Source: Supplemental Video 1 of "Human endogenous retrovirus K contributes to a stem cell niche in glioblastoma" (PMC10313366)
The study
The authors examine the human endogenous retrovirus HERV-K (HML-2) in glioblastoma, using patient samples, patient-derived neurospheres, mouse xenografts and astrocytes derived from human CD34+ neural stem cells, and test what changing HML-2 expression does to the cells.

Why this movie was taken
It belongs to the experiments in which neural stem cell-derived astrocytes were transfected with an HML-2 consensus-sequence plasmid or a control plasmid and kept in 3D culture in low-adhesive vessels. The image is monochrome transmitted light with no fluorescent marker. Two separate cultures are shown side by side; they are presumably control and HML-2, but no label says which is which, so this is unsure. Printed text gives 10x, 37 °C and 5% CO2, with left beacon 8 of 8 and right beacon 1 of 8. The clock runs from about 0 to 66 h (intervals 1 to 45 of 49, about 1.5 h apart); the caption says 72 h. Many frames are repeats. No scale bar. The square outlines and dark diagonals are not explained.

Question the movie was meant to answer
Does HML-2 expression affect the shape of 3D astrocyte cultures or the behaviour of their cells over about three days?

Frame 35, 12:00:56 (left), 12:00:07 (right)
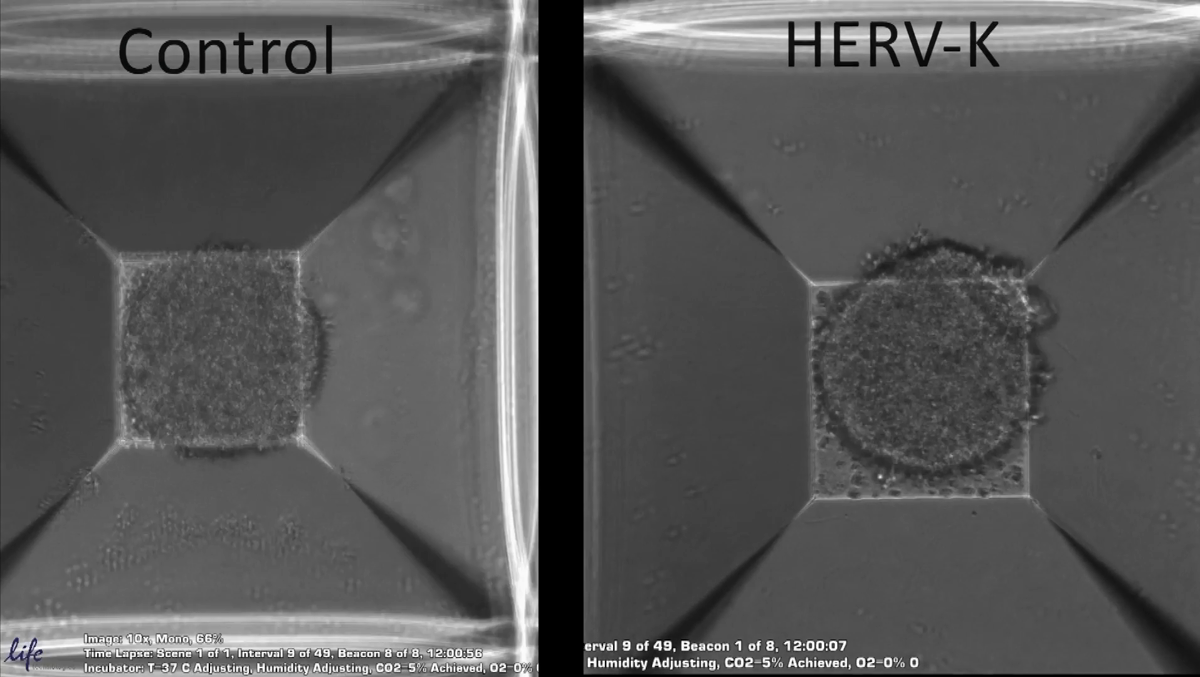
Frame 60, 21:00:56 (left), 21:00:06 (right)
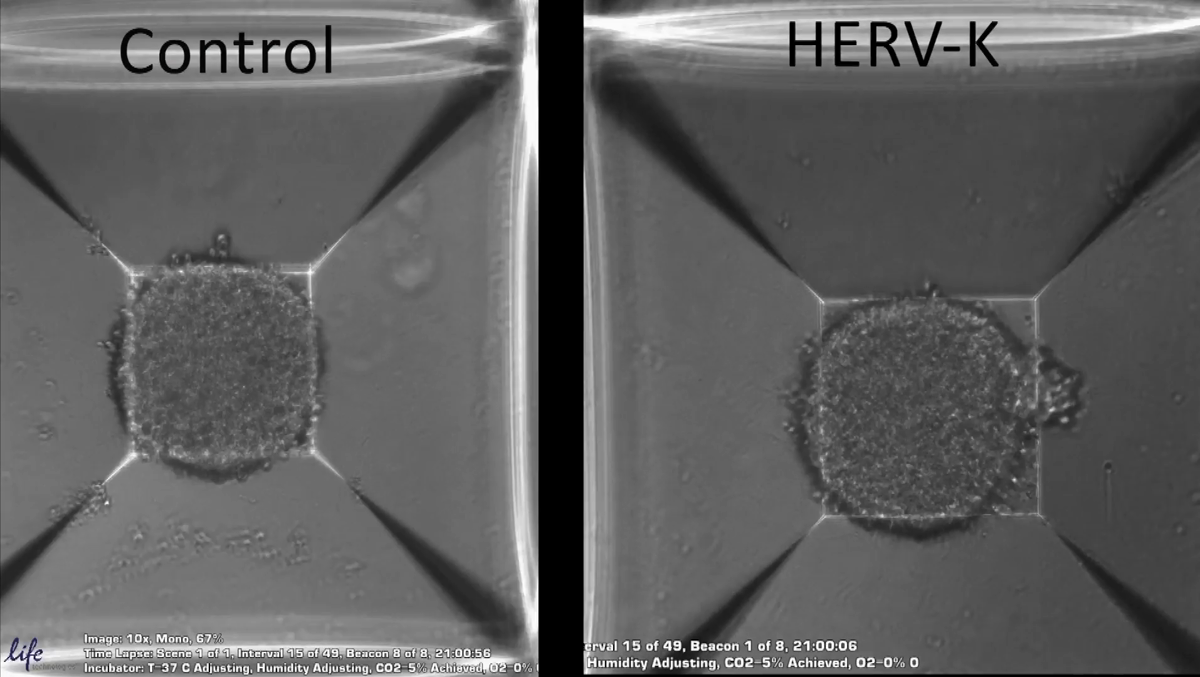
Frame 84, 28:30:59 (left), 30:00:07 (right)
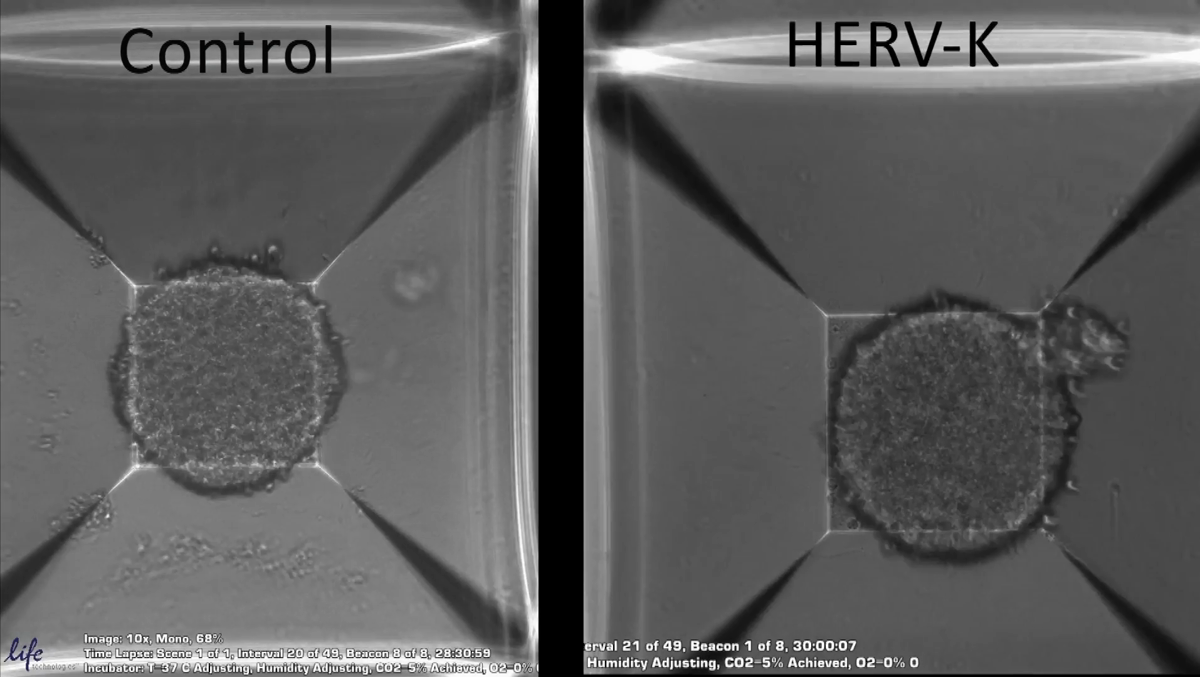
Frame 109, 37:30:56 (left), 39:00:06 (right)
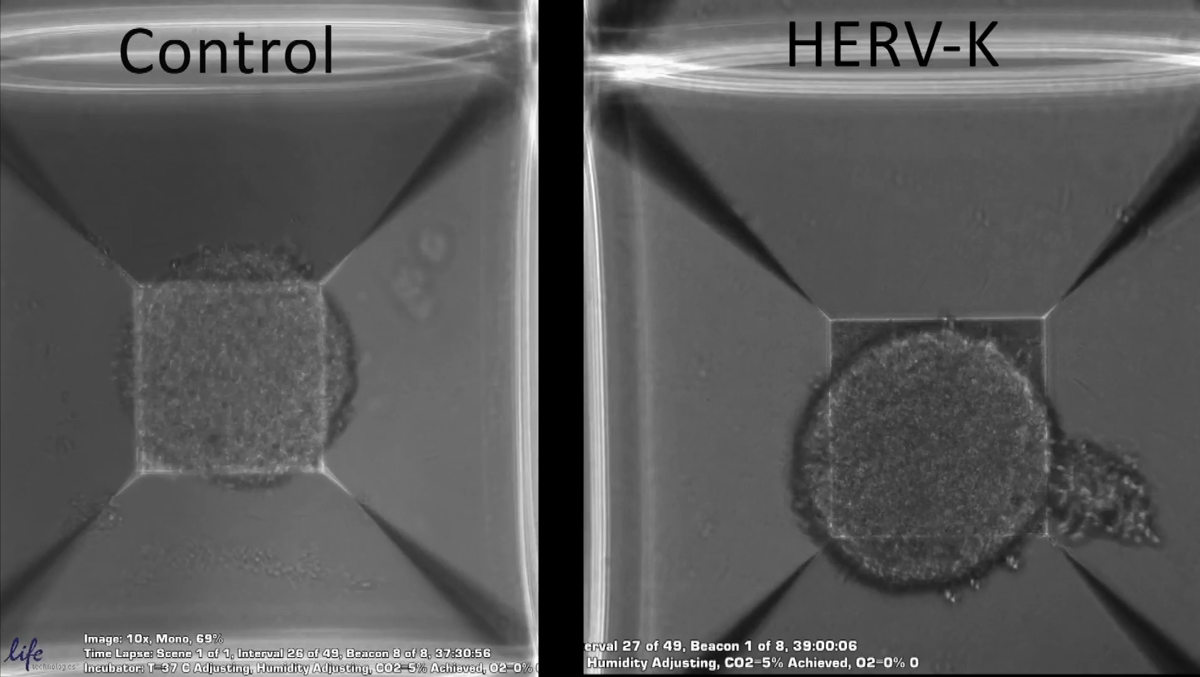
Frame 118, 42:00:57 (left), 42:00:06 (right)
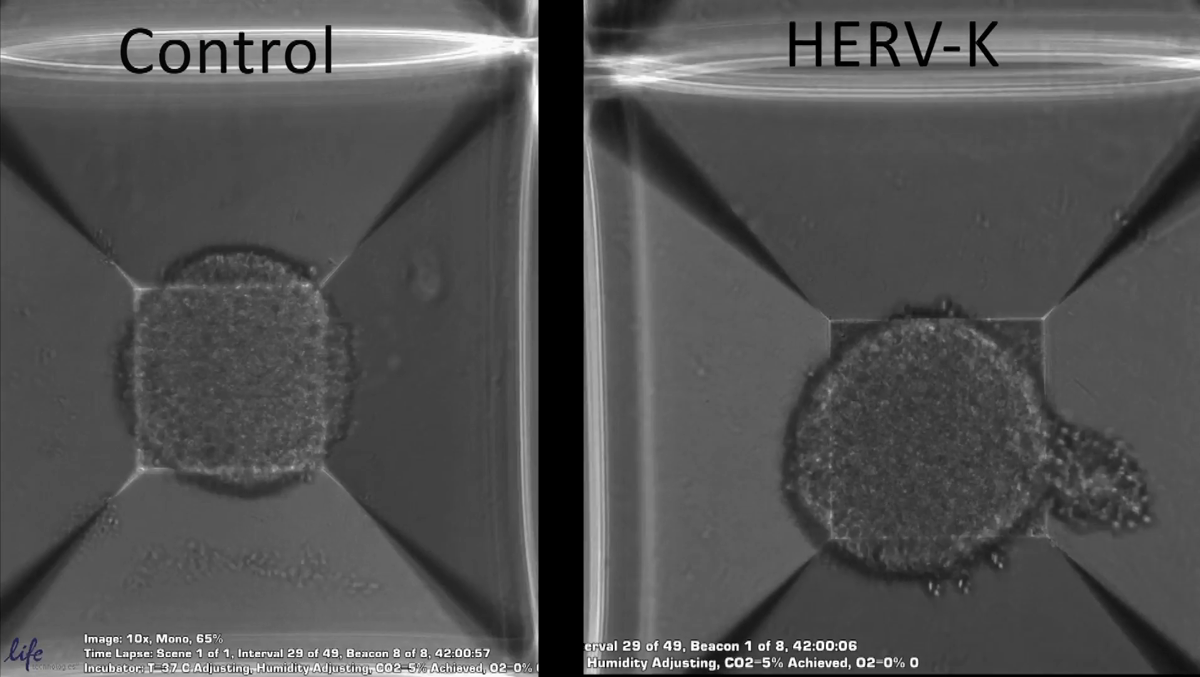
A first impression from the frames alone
An attached cluster of rounded cells persists for over 50 h without compacting into the HERV-K core. A knob visible at 12 h becomes a clear cluster by 15 h, enlarges to about 25 h, and travels with the core through every shift to 66 h. Its cells stay distinct and grape-like with gaps between them until focus softens after about 52 h, and notches against the core keep returning. In other spheroids, cells with enough cadherin adhesion and cortical tension usually round in within a day. Staying attached while failing to coalesce implies an intermediate state: enough contact to be towed, too little to be absorbed. This could be an HML-2-high subpopulation, since transient transfection is usually mosaic, or untransfected cells, or dying cells. The control shows no equivalent. Only one aggregate per condition is shown.

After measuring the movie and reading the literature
A loose cell clump stays on one spheroid
In the one HERV-K spheroid filmed, a clump of loosely packed cells bulges out at about 12 hours and stays attached to the end at 66 hours, but only one well per condition is shown and loose, uncompacted cells also sit on the control well's walls, so the cause is untested.

What cannot be answered comes first. The claim of intermediate adhesion needs replicate wells, a marker of HML-2-expressing cells, a death stain and adhesion staining. The movie has none, and there is no other movie. The comparison is 1 HERV-K aggregate against 1 control.

Dissociated cells in a low-adhesive microwell normally pull together into one smooth ball. On the HERV-K ball a lobe is attached in 37 of 37 distinct images from 12 to 66 h; the control ball has none. A bright patch on the core's upper right corner precedes it. Hand-outlined projected area rises from 2737 px2 at 15 h to 5290 at 24 h, is flat to 31.5 h, then reaches 8045 at 37.5 h and 10662 at 66 h. The later steps exceed a +-4 px outline error, so the first reader's 'enlarges to about 25 h' is wrong for projected area, though rotation and defocus may contribute. An identical reach measure on both panels points at the lobe in 7 of 7 images from 15 to 42 h, but the smallest of these values lies inside the control range, and the measure failed at 12, 46.5 and 52.5 h. Cells look separate at 24-28 and 49-52 h but streaky and stalked at 45-46.5 h. After about 52 h focus is too poor to judge compaction.

The lobe swung from +30 to -47 degrees. Core texture could be matched in only 2 of 17 intervals, both turning the same way as the lobe: towing is suggested, not shown.

Loose cells are not special to HML-2. The control well carries an arc of loose cells and an uncompacted corner clump to 66 h, although these sit on the wall, not on the core. Loose cells on the HERV-K floor disappear from view as the lobe emerges, a possible but unproven source. The panels are shown at different scale.

The paper cites this movie for migration and satellitosis; Figure 9C boxes a detached clump in the HML-2 well. The attached lobe is not described or counted in the passages, Figures 8 and 9, or supplement text I read. The nearest opened work is exclusion of adhesion-deficient cells from colon cancer spheroids; satellites that attach and fuse in microwells are also known. What remains new is one anecdote.

I commit to a weakly cohesive excluded minority (about 0.55), with HML-2-driven budding (0.2) and dying cells (0.15) open.

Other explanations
1. HML-2-driven budding or collective outgrowth from a mosaic subpopulation: about 0.2. For: seen in the HML-2 panel (1 of 1) and not the control core (0 of 1); patch on the core before the bulge, later enlargement, stalk and elongated arrays; pathway enrichment for migration and invasion. Against: n=1; no marker; detached clumps also in the control; the paper cites that lowering HML-2 decreased adhesion in AT/RT cells, opposite to HML-2 loosening cells.
2. Dying or dead cells after transfection: about 0.15. For: round, refractile, spaced cells. Against: attached for 54 h, changes shape, has elongated textures. No death stain, so not excluded.
3. A second small aggregate in slow fusion: about 0.07. For: two lobes and a notch. Against: no compact aggregate is seen arriving.
4. Optical or editing artefact: about 0.03. Against: resolved into cells in many independent images and crosses the well edge. Focus and projection do affect size and late texture.

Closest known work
Nearest opened: PMC5773514: a small fraction of colon cancer cells does not integrate, stays as round cells at the spheroid border, and lacks adhesion molecules. Same: loosely associated excluded cells beside a compact spheroid. Different: single cells, not one lobe; colon cancer; molecular cause proven. Left as new: one anecdotal, long-lived attached lobe on an HML-2-transfected astrocyte aggregate.
PMC10313366 (source, opened): claims satellitosis from this movie; does not describe the attached lobe.
PMC10419262 (opened): second-seeded DU 145 cells form satellites that attach and fuse by 8 h (sharp), 24 h (concave) or 55 h (flat wells); larger batches stay independent. Different: deliberate second seeding, mostly complete fusion.
PMC7788919 (opened): E-cadherin-null ES cells sort from wild type; enveloping pattern.
PMC9461702 (opened): doublet fusion; death debris and single cells in microwells.
PMC6023212 (opened): aggregates that stay loosely connected on one agarose type.
PMC8213802 (opened): HML-2 in AT/RT; adhesion discussed, no aggregate shape found.
PMC7387529 (opened, no passage matched).

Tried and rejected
Automatic core/cluster segmentation: failed on well edges (a check gave no output); replaced by hand outlines with a +-4 px test. Unscaled panel comparison: rejected, HERV-K shown about 1.15x larger. Core co-rotation: usable in 2 of 17 intervals only. Single-cell motility: not measured, 1.5 h spacing, drift and refocusing. 'No control equivalent': holds for the core flank, not for loose clumps in the well. 'Enlarges to about 25 h': rejected for projected area. 'Cells stay grape-like': only partly true.

